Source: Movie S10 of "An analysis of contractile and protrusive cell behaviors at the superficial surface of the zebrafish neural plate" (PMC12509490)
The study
The authors film the superficial surface of the neural plate in the prospective hindbrain of living zebrafish embryos, at the stage when the plate converges on the midline and internalizes to form the neural keel. They compare wild-type embryos with mutants lacking function of the cell-cell adhesion protein Cdh2.

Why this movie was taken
It is part of the mutant analysis. The embryo is a cdh2 fr7/fr7 mutant. A scattered group of cells carries utrCH-RFP (magenta), which binds actin; green is membrane-GFP, showing cell outlines. Mosaic labelling lets the edges of single cells be seen against their neighbours. Single panel, dorsal view, maximum projection of a confocal stack. Anterior is up; the arrowhead at lower right marks the neural plate midline, so medial is to the right for the magenta cells. Frames are 11 s apart; 70 frames, about 13 min. No clock is printed, and the scale bar length is not given in the caption.

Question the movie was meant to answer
How are cell protrusions oriented relative to the midline in neural plate cells of a cdh2 mutant?

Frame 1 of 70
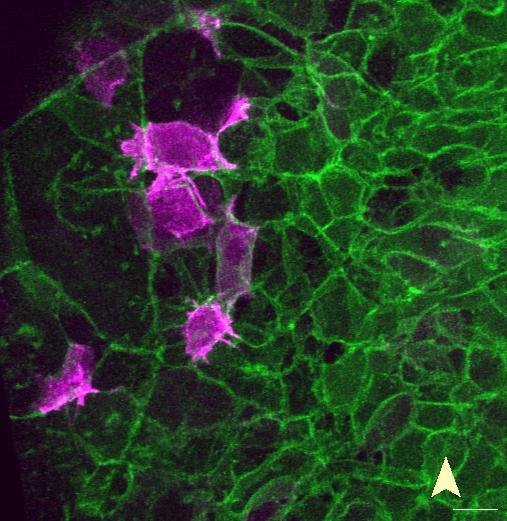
The superficial neural plate of the prospective hindbrain is a sheet of cells that normally converges on the midline and internalizes to form the neural keel. Cells in such a tissue can shrink their surface by actomyosin contraction and crawl with actin-rich protrusions. Cdh2 (N-cadherin) couples neighbours and links their junctions to actin, and mutants lacking it fail to complete convergence and internalization, most strongly in the hindbrain (PMC6372647). This movie asks whether mutant cells still direct their protrusions medially.

The scattered utrophin reporter shows F-actin in single cells, and here the labelled cells are already protrusive, but not all toward the midline. The large anterior cell bears an actin-rich, ruffled cluster on its lateral side and a pointed medial corner. A broad actin-rich foot lies medial-anterior to it, joined by a narrow link, so it could be an arm of this cell or part of a neighbour. The small posterior cell has spikes around much of its edge, the longest reaching medially, while the dimmer cell between is stretched along the anterior-posterior axis, with a slender process at its anterior end. Nearer the midline, many membrane outlines are elongated mediolaterally. The very large, faint outlines laterally probably belong to the overlying enveloping layer, superimposed by projection. One frame cannot tell extension from retraction, so any directional bias remains to be tested.

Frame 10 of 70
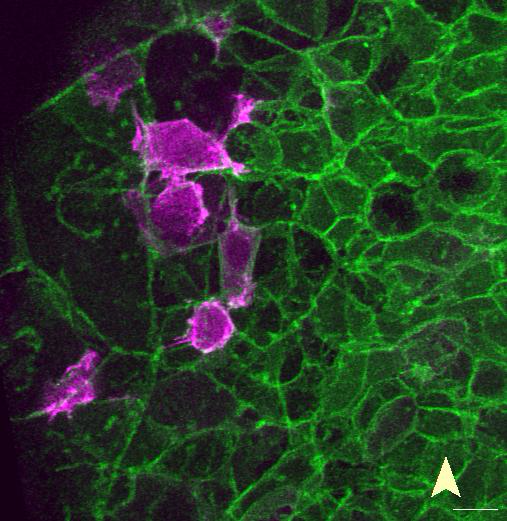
The mutant cells are remodelling their actin within about 100 s, and protrusive activity switches sides instead of settling on the medial edge. The small posterior cell withdraws the medial spikes that were its longest within about 60 s and rounds up, concentrating F-actin around its cortex. It then sends out fine lateral processes, whose tips move outward while the cell body stays still. They are therefore probably new filopodia, since retraction fibres would be left behind by a body moving away. The dim elongated cell instead builds an actin-rich ruffle at its posterior-medial end while keeping its slender anterior process.

The large anterior cell condenses its lateral ruffles into a narrower process pointing anteriorly, yet also extends its medial corner into a small foot. Its link to the medial-anterior foot thins to faint threads and almost parts at about 65 to 75 s, then touches again, so the foot may be a separate cell. Its posterior neighbour replaces a straight medial border with a lobed, actin-rich one. Medial protrusion therefore persists without Cdh2, but is not exclusive. Two unlabelled cells nearer the midline become rounder, probably preparing to divide, although no chromosome marker confirms this.

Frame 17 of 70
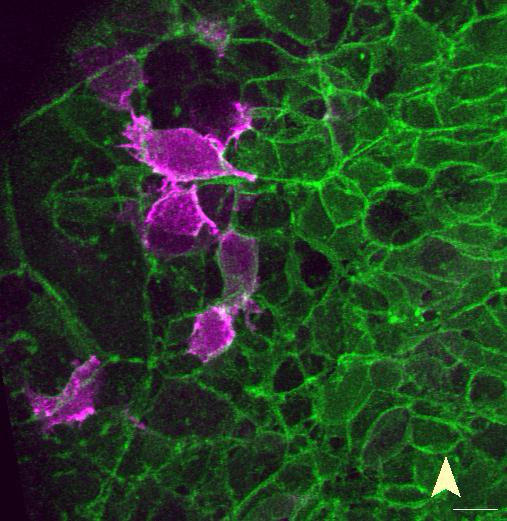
The mutant cells can sustain a medial protrusion, but they maintain opposing ones too. Over about 77 s the large anterior cell draws its medial corner into a thin, actin-rich process along its neighbours' border. The process forms more by narrowing behind the tip than by reach, as the tip stays put at first and then advances only slightly. The cell's lateral end, which had narrowed, spreads again into a spiky cluster. This bipolar activity could pull the cell both ways, though traction is not measured here.

The posterior neighbour consolidates its lobed medial border into one tapered posterior-medial arm reaching the dim elongated cell. Actin polymerization probably persists at the tip while the flanking membrane retracts. The dim cell turns its ruffle into a branched posterior-medial process as its slender anterior one fades.

The small posterior cell lengthens its fine lateral processes for another 10 to 20 s, then collapses them into a ruffled lateral edge, without moving laterally. They behave as short-lived filopodia and not as a stable leading edge. The cell becomes angular again, so its rounding was transient. The two unlabelled cells nearer the midline stay round and have not divided.

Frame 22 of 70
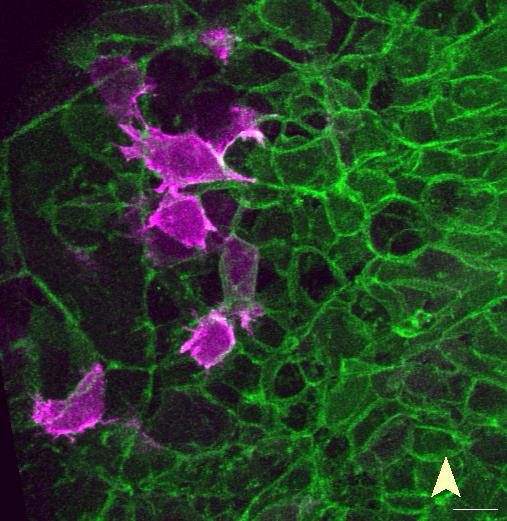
The mutant cells keep protruding away from the midline while one medial process simply holds its position. Over about 55 s the large anterior cell's thin medial process neither advances nor retracts, and its lateral end keeps a few coarse spikes, so the cell remains bipolar. The actin-rich link medial-anterior to it brightens and curves around the unlabelled neighbour, ending in a toothed, F-actin-rich tip. The neighbour's surface may guide it, but overlap with a dim cell just anterior leaves its ownership uncertain.

Nearer the midline, the more medial of the two rounded, unlabelled cells lengthens mediolaterally and begins to narrow at its waist, as expected of a cell entering cytokinesis. Its partner is still round.

The posterior neighbour shortens its tapered arm into a blunt corner, so that arm was not lasting. The small posterior cell grows new lateral and posterior-lateral spikes without first rounding or shifting medially, which again fits active protrusion. The dim elongated cell keeps its posterior-medial ruffle, now bearing several short spikes.

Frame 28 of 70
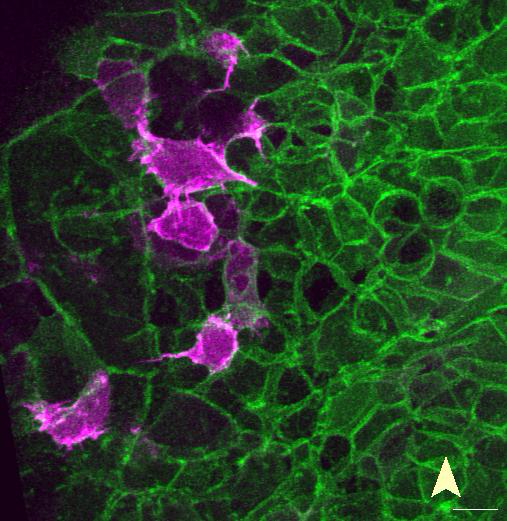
Protrusions in these mutant cells can be long and persistent yet point away from the midline. Over about 66 s the small posterior cell merges its lateral spikes into one actin-rich process that lengthens to about a cell diameter, mostly in the last 45 s, while its body barely moves relative to its neighbours. That supports active, probably polymerization-driven extension over a retraction fibre. The far-lateral cell keeps its lateral spikes while its thin medial process fades to a fragment. The anteriormost cell sends a process posteriorly whose tip then turns laterally, perhaps following a neighbour's surface.

Nearer the midline, both rounded cells now appear to divide. The more medial one resolves first into two profiles side by side across the mediolateral axis, and its neighbour then lengthens, pinches at its waist and separates into anterior and posterior daughters. Only membrane is labelled, so cytokinesis is inferred from shape, but division evidently proceeds without Cdh2 and in more than one orientation.

The large anterior cell holds its medial process at about the same length. The toothed tip of uncertain ownership splits into anterior and posterior spikes. The posterior neighbour loses its medial spikes and smooths its actin-rich edge, with fine strands still spanning the gap to the large cell.

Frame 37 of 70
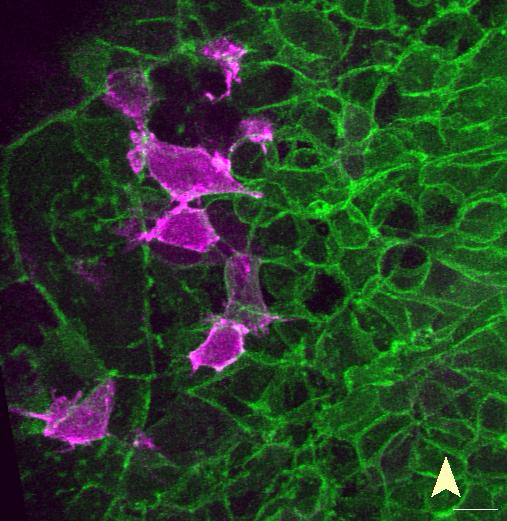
The mutant cells keep redistributing protrusions, so even a long, persistent process is not a fixed direction of travel. Over about 99 s the small posterior cell holds its long lateral process for the first third, then dismantles it, passing through a shorter posterior-lateral spike to a blunt corner. The body meanwhile drifts slightly medially, so the process did not draw it laterally.

The link between the large anterior cell and the toothed tip thins to a strand and fades, while F-actin builds up first as a line and then as a bulge on the large cell's edge at the foot of the strand. This looks like withdrawal of a connecting process, but from which end is unclear. The large cell's medial process holds, while its lateral spikes give way to rounded lobes, possibly blebs.

The posterior neighbour instead extends a stout lateral process. The dim elongated cell sends fine spikes medially and also gathers a bright actin patch at its anterior end. The far-lateral cell lengthens a lateral spike, yet for most of the interval a continuous thread also runs medially from it to a small foot. That thread fades by the end and leaves the foot behind, so the foot could be its tip or part of another cell.

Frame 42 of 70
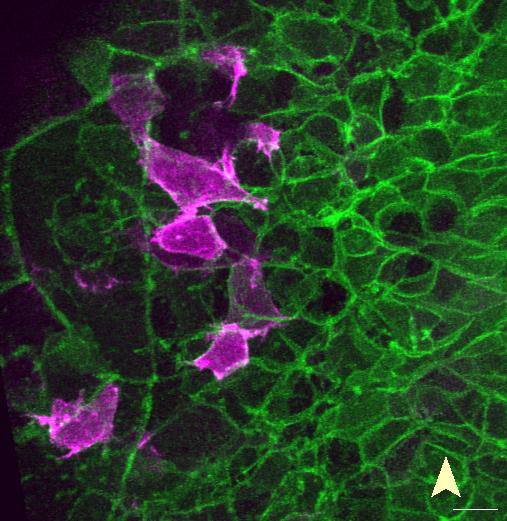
The mutant cells now trim several lateral protrusions while actin-rich spikes appear at new sites. Within about 55 s the large anterior cell resorbs its lateral lobes. The F-actin bulge on its medial-anterior edge, where the lost link ended, sprouts anterior-pointing spikes. Actin is thus being assembled there and not only withdrawn, though the spikes could belong to this cell or to another one pressed against it. The medial process keeps its length, and its tip spreads into a small forked foot.

The strand around the round neighbour breaks up, yet the detached-looking toothed tip stays F-actin-rich and grows medial and posterior spikes. Surviving without the link suggests that the tip belongs to another cell, perhaps one partly out of view.

The posterior neighbour retracts its stout lateral process to a blunt corner, and the far-lateral cell shortens its lateral spike to about half. The dim cell gathers its medial spikes into a tapered point. The shift is not uniform, because the small posterior cell, though its body edges medially, draws out a fine lateral process again.

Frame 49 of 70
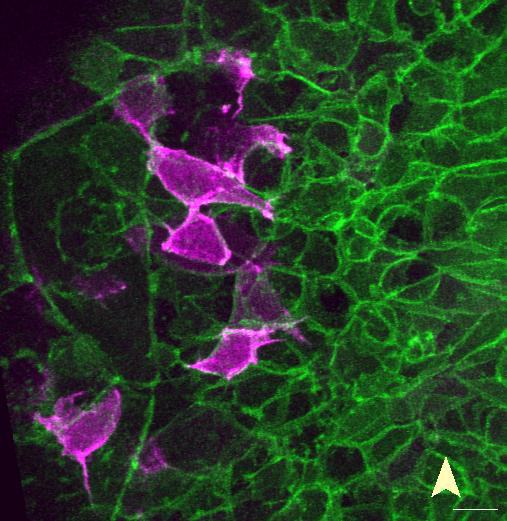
The mutant cells build new protrusions in several directions, and some become bipolar along the mediolateral axis. Over about 77 s the small posterior cell adds medial F-actin-rich spikes while its fine lateral process broadens into a tapered point, so a medial protrusion does not suppress the opposite one. The far-lateral cell instead sends a long, thin process posteriorly, mostly in the second half of the interval, probably by rapid actin polymerization.

The large anterior cell thickens its medial process and turns the foot posteriorly. Its posterior neighbour becomes triangular as their contact narrows to an actin-rich neck, suggesting tension on a surviving attachment without Cdh2.

Faint signal now joins the toothed tip to the dim cell just anterior, curving around the round neighbour and reaching down to the spiky bulge at the large cell's edge. One dim, overlapping cell could therefore own both the tip and the bulge. The far-lateral cell's supposed medial foot enlarges into a small actin-edged patch without a visible link, so it may be a separate cell.

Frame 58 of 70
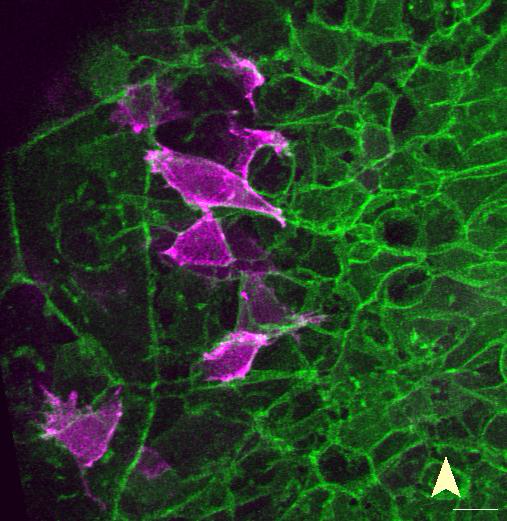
The mutant cells now convert some medial activity into sustained extension, while several lateral protrusions collapse. Over about 99 s the large anterior cell fills its thin medial process into a broad wedge. The foot first grows a posterior hook, which then shortens as the wedge tip ends farther medially. The lateral end stays anchored, so the cell elongates mediolaterally more than it travels. Actin assembly probably advances the tip while cytoplasm follows.

The small posterior cell resorbs its lateral taper to a blunt, ruffled edge and loses its short medial spikes. A branched, F-actin-rich process beside it reaches farther medially, though it may belong to the dim cell. The labelled cell lateral to the large one withdraws its connecting process to a bright stub and spreads a faint medial sheet. The far-lateral cell instead raises anterior fingers as its posterior process dims, so medial bias is not uniform.

The spiky bulge at the large cell's edge and the toothed tip join into one bright arm around the round neighbour as the dim signal beside them fades. The arm meets the large cell only at a tapered base, so it may be a single separate cell abutting it, although a branch of the large cell is not excluded.

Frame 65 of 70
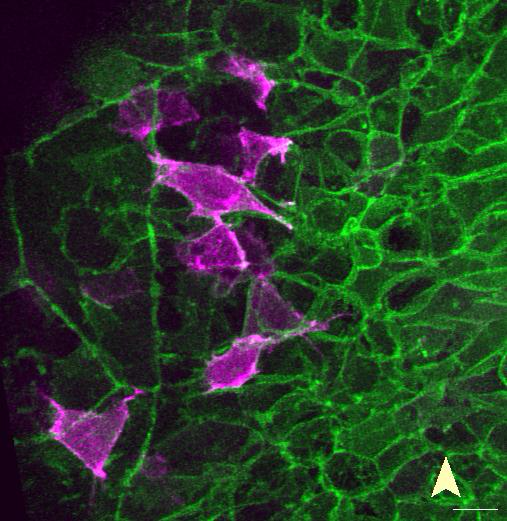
The mutant cells consolidate scattered protrusions into fewer, tapered ones, several of them medial, so medial extension can win out without Cdh2. Over about 77 s the long process beside the small posterior cell trims its branches and reaches farther medially, while that cell's lateral edge smooths. Its base stays continuous with the cell, though the dim cell still overlaps it. The large anterior cell keeps its medial wedge, and a finer F-actin-tipped branch appears beside it in the second half of the interval, probably a new filopodium following the neighbour's border.

The posterior neighbour withdraws its lateral point as its medial corner advances slightly, keeping the actin-rich neck. The far-lateral cell resorbs its anterior fingers into a triangle with actin-rich corners, one bending medially and another posterior, so it remains multipolar.

The arm around the round neighbour broadens into a compact body with a blunt base and loses its lateral spikes, so it is more likely a separate cell than a branch of the large cell.

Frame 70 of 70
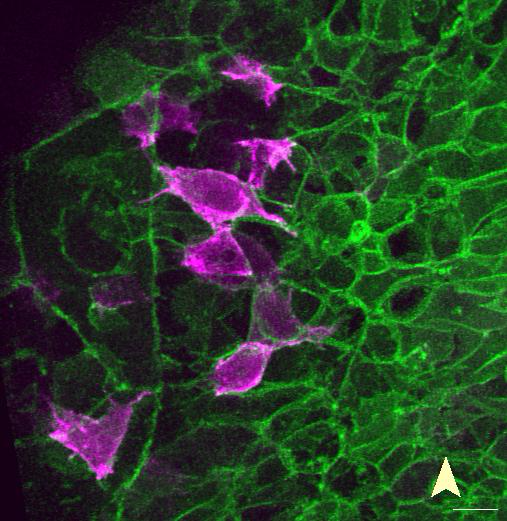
The mutant cells end the movie still medially protrusive but not committed to that direction. Over about 55 s the long process beside the small posterior cell shortens, its fine tip collapsing into a broader, forked end. Meanwhile the cell body shifts slightly medially and its lateral edge smooths. Contraction against an anchored process could pull the body, but general tissue drift could also contribute.

The large anterior cell keeps its medial wedge, thinning it as the body becomes fuller. A fine lateral process lengthens from its medially shifting lateral end. The tip of this process reaches farther laterally for most of the interval, so it is more likely a new filopodium than a passive retraction fibre, although the receding body adds to its length. Its posterior neighbour redevelops an actin-rich lateral point yet keeps its medial corner, again becoming bipolar. The far-lateral cell extends its medial arm, while the compact cell around the round neighbour sprouts spikes both laterally and medially, so its consolidation was brief.

Without Cdh2, medial protrusion therefore remains possible but coexists with other directions; whether the bias is reduced requires counts against wild type.

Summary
The neural plate converges on the midline, and its cells can contribute by contraction and actin-rich protrusion, with adhesion probably letting neighbours pull on one another. In this cdh2 mutant, the protrusive machinery still works, but its direction is unstable. At 0 s, labelled cells bear protrusions on several sides. By about 60 s the small posterior cell has lost its medial spikes and then extends fine lateral ones. By 300 s it has built a lateral process about a cell diameter long, which it dismantles by 400 s. Between about 230 and 300 s two rounded, unlabelled cells nearer the midline appear to divide, one mediolaterally and one anterior-posteriorly. The large anterior cell is bipolar for much of the movie, and from about 530 to 630 s it fills its thin medial process into a wedge. A long medial process also forms beside the small posterior cell by 630 s, then shortens by 760 s, while the far-lateral cell ends the movie multipolar. Despite this, the labelled cell bodies shift medially over the 13 min, by roughly half to nine tenths of the scale bar. Polymerization probably drives extension; contraction and traction were not measured.

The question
Protrusions point in many directions, including medially, laterally, anteriorly and posteriorly, and several cells are bipolar along the mediolateral axis. Medial protrusions can last: the large anterior cell keeps one from frame 17 to 70. Lateral ones can also be long (frame 28) or coexist with medial ones (frames 1, 22, 49 and 70). Medial extension is most prominent in frames 58 to 65, but the far-lateral cell is an exception. In the wild-type companion Movie S5, two adjacent cells keep a broad, toothed, actin-rich fringe along their medial edges, unlike the changing tapered processes here. Other work also reports medially oriented protrusions in untreated neural plate cells (PMC4717579). The movie therefore answers partly: orientation is mixed and medial protrusion does not require Cdh2. The contrast suggests weaker orientation, but few cells, uncertain ownership of some processes and incomplete views of lateral edges in the wild-type movie prevent a firm conclusion about reduced bias.

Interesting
First, labelled cells move medially relative to a border in the probable enveloping layer: the large cell's lateral end lies beyond that border in frame 1 but medial to it by frame 70, and the border itself moves much less. In the wild type, neural plate cells likewise move under a stationary enveloping layer (Movie S11), and lateral cdh2 mutant cells were initially slightly faster than wild type in another study (PMC6372647). Sliding beneath this layer may thus survive without Cdh2. I am fairly sure of the displacement, less of the layer. Depth-resolved tracking in both genotypes would test this.

Second, the large cell and its posterior neighbour stay joined as their broad contact thins to strands and then to a narrow, actin-rich neck (about frame 33 onward). It could be residual adhesion through another cadherin, or a bridge between sister cells. The neck is clear but its nature is a guess; junction and midbody markers, then laser cutting to test tension, would help.

Third, actin-rich processes curve around one round neighbour (frames 22 and 58), perhaps guided by its surface. They probably belong to a separate cell overlapping the large one, because the link almost parts early on and the arm ends as a compact body. I am moderately sure of the shape and less sure of ownership. Multicolour mosaics and ablation of the neighbour could test guidance.

